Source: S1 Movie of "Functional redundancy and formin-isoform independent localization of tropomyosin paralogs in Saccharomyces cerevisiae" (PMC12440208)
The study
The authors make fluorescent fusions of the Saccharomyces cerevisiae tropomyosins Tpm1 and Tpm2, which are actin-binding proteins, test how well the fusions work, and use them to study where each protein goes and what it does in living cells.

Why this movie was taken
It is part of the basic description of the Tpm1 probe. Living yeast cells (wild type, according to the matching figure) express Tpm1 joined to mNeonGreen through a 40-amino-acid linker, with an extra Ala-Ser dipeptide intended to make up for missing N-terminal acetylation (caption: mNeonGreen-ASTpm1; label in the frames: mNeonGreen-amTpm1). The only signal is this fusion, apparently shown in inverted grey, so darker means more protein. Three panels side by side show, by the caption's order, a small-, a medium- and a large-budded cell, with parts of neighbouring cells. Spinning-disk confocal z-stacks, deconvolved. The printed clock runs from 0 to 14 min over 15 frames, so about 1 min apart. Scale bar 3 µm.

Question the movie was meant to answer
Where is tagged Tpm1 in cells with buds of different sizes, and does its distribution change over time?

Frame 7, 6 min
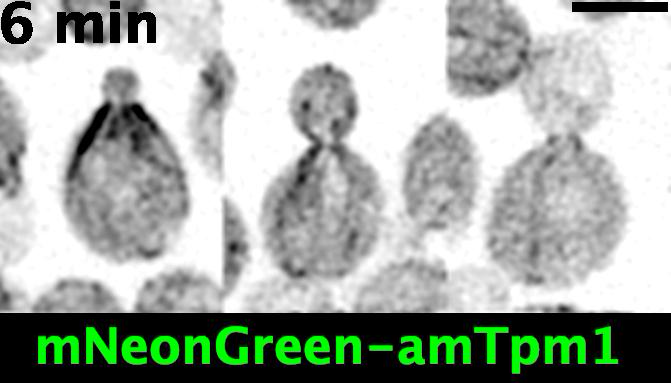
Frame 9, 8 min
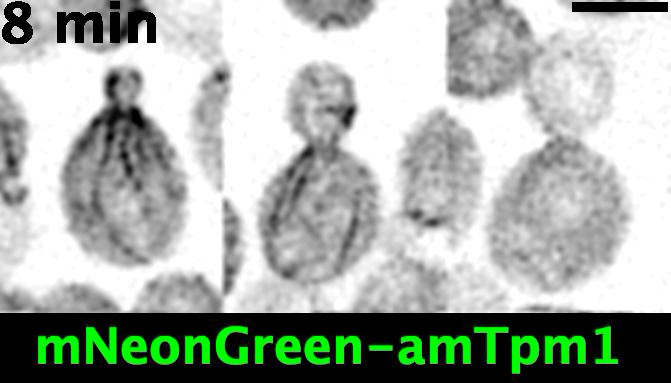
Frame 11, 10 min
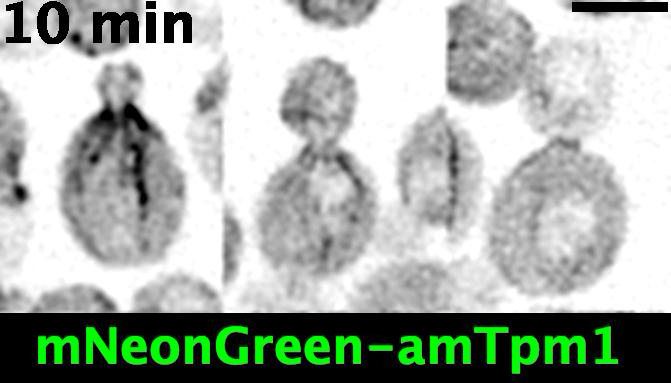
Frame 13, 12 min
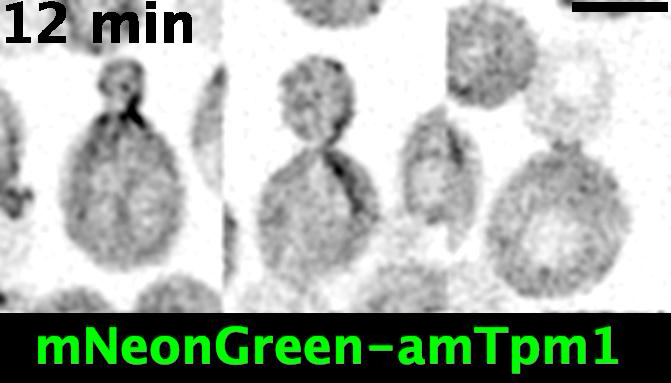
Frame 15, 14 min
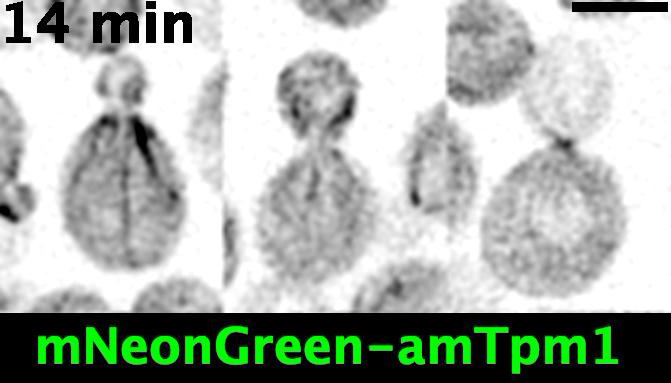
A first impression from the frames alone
Tpm1 at the division neck comes, fades and returns before condensing. Seen: a short Tpm1 band spans the neck at 10 min, resolves into two strong foci at opposite edges at 11, nearly fades at 12, returns as two adjoining foci at 13 and is one compact spot at 14, while the mother has almost no cables. Inference: an actomyosin ring seen edge-on that assembles patchily or in pulses before closing. Tpm1 may load and unload before the filaments are stable, rather than accumulating steadily. A brief loss of focus at 12 min, or clustered short cables, could look the same.

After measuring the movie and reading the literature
Tpm1 ring at yeast neck dims for one frame
In one dividing yeast cell the tropomyosin Tpm1 at the neck brightened into two spots, dimmed for a single one-minute frame and brightened again, but the same neck flickered by a similar fraction before the two spots appeared, so a true pulse of the division ring is not shown.

A dividing budding yeast builds a ring of actin and myosin at the neck between mother and bud. Does tropomyosin Tpm1 join it steadily, or come and go?

What would prove a pulse could not be tested here: there is no myosin marker, no raw z-stack and only one Tpm1 ring movie.

What is seen is as the first reader described, once, in one cell. A band at 10 min becomes two bright spots at 11, fades at 12, returns as two spots at 13 and is one spot at 14. Neck brightness relative to the mother is 1.87, 3.01, 1.74, 2.71 and 2.85. At 12 min the neck is no brighter than the mother's own bright spots, yet weak peaks stay where the spots were. Bleaching and clipping do not explain it.

Is the dip special? Probably not. Measured the same way, this neck lost 54% of its excess at 12 min, but also 45% at 1 min, 48% at 4 min and 37% at 9 min, before any two-spot structure. At 7 min a crossing cable alone raised it to 2.30. Only the brightness on either side of the later dip is greater. Once-a-minute images of passing cables and thin, fast-renewing ring filaments could look like this.

Focus is a second rival. A model shift large enough to dim the ring should narrow the neck outline and dim its cytoplasm. The outline did not change, but the bud was slightly dimmer and spot contrast fell, as a shift would give. The optics are guessed and the Methods do not say how the stacks were displayed.

The one comparable movie, of Tpm2, shows two spots, a bar, then loss, with no dip, though its display is clipped. The printed mNG-Tpm1 ring shows no dip; the mNG-Tpm2 one is ambiguous. S3 and S4 show mating.

Fig 1A prints this very cell and its faint frame without comment; S2 Fig shows cables only. Ring labelling by related probes was reported before. A study scoring Tpm2-GFP proposed two phases of ring formation, without loss and return in one cell. I found no report of a Tpm1 pulse.

My reading: a real one-frame dip in an ordinary ring, most likely uneven early filaments and cable traffic, then focus; true unloading and reloading about one in ten. Imaging with Myo1 every 5 to 10 s in many cells would settle it.

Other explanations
1) Focus or missing slices at frame 13, about 25%. For: bud median is lowest there (24, 20, 29 at frames 12 to 14) and bud-side neck signal dips (45, 41, 60); spot contrast falls (mid/peak 0.62, 0.76, 0.69), as a shift would also give; vacuole contrast suggests few planes rather than a full projection (inference); Methods give neither step size nor projection for these movies. Against: in a model ring of 0.64 micrometre, the shift needed (about 0.4 to 0.5) narrows the neck outline by 4 to 12 px and cuts neck cytoplasm to about 0.5 to 0.75; outline width did not change and mother-side signal rose (94 to 104). The optics in the model are guessed. 2) True loss and reloading of Tpm1 on a standing ring, about 10%. For: both arms dim together in place. Against: 1 dip, 1 frame, 1 cell; earlier flicker of similar fraction; absent in the 1 Tpm2 movie and the mNG-Tpm1 montage; no marker. 3) Cables or patches at 11 min, real ring only from 13 min, about 10%. For: cables enter the neck throughout. Against: same spot positions at 11 and 13 min, faint arms between. 4) Bleaching, clipping, splicing or display scaling: not supported, since the signal recovers, the neck is not clipped and the mother level is flat.

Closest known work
Nearest: PMC9592052 (opened in passages): mNG-Tpm1 and mNG-Tpm2 in the budding yeast contractile ring, live; same structure and probe family; no dip in the passages read; its movies not seen. PMC4038553 (opened in passages): Tpm2-GFP at the neck scored against spindle length; ring formation called biphasic, an early anaphase phase needing Iqg1 and Rvs167, then a later one that assembles or stabilises the ring; differs in being population scoring of Tpm2, with no loss and return in one cell; its iqg1-1 rings disassemble without contracting, a mutant effect. PMC5077295 (abstract only): fission yeast rings expel actin bundles during contraction; other species and stage. PMC4714816 (abstract only): formins Bni1 and Bnr1 switch at the division site before cytokinesis. Left as new: only the one-frame dip in one cell, whose cause is untested. No report of a Tpm1 pulse found in 7 searches of titles and abstracts.

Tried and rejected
An automatic search for the narrowest neck row locked on wrong rows; hand-read centres replaced it. The random-box comparison in a check let boxes leave the cell; the stricter one in a check agrees. The same tracker failed on several frames of the small- and medium-budded cells (centres jump, impossible dips above 1), so these are not used as controls for flicker; only the earlier frames of the large-budded neck are. The S2 ring is clipped at 255 in frames 2 to 6, so shallow dips there are invisible; a dip as deep as in S1 should fall below clipping (inference). The mother outline area varied (19342, 16948, 16491 px at frames 12 to 14); the mask touches neighbours, so it is neither for nor against focus.

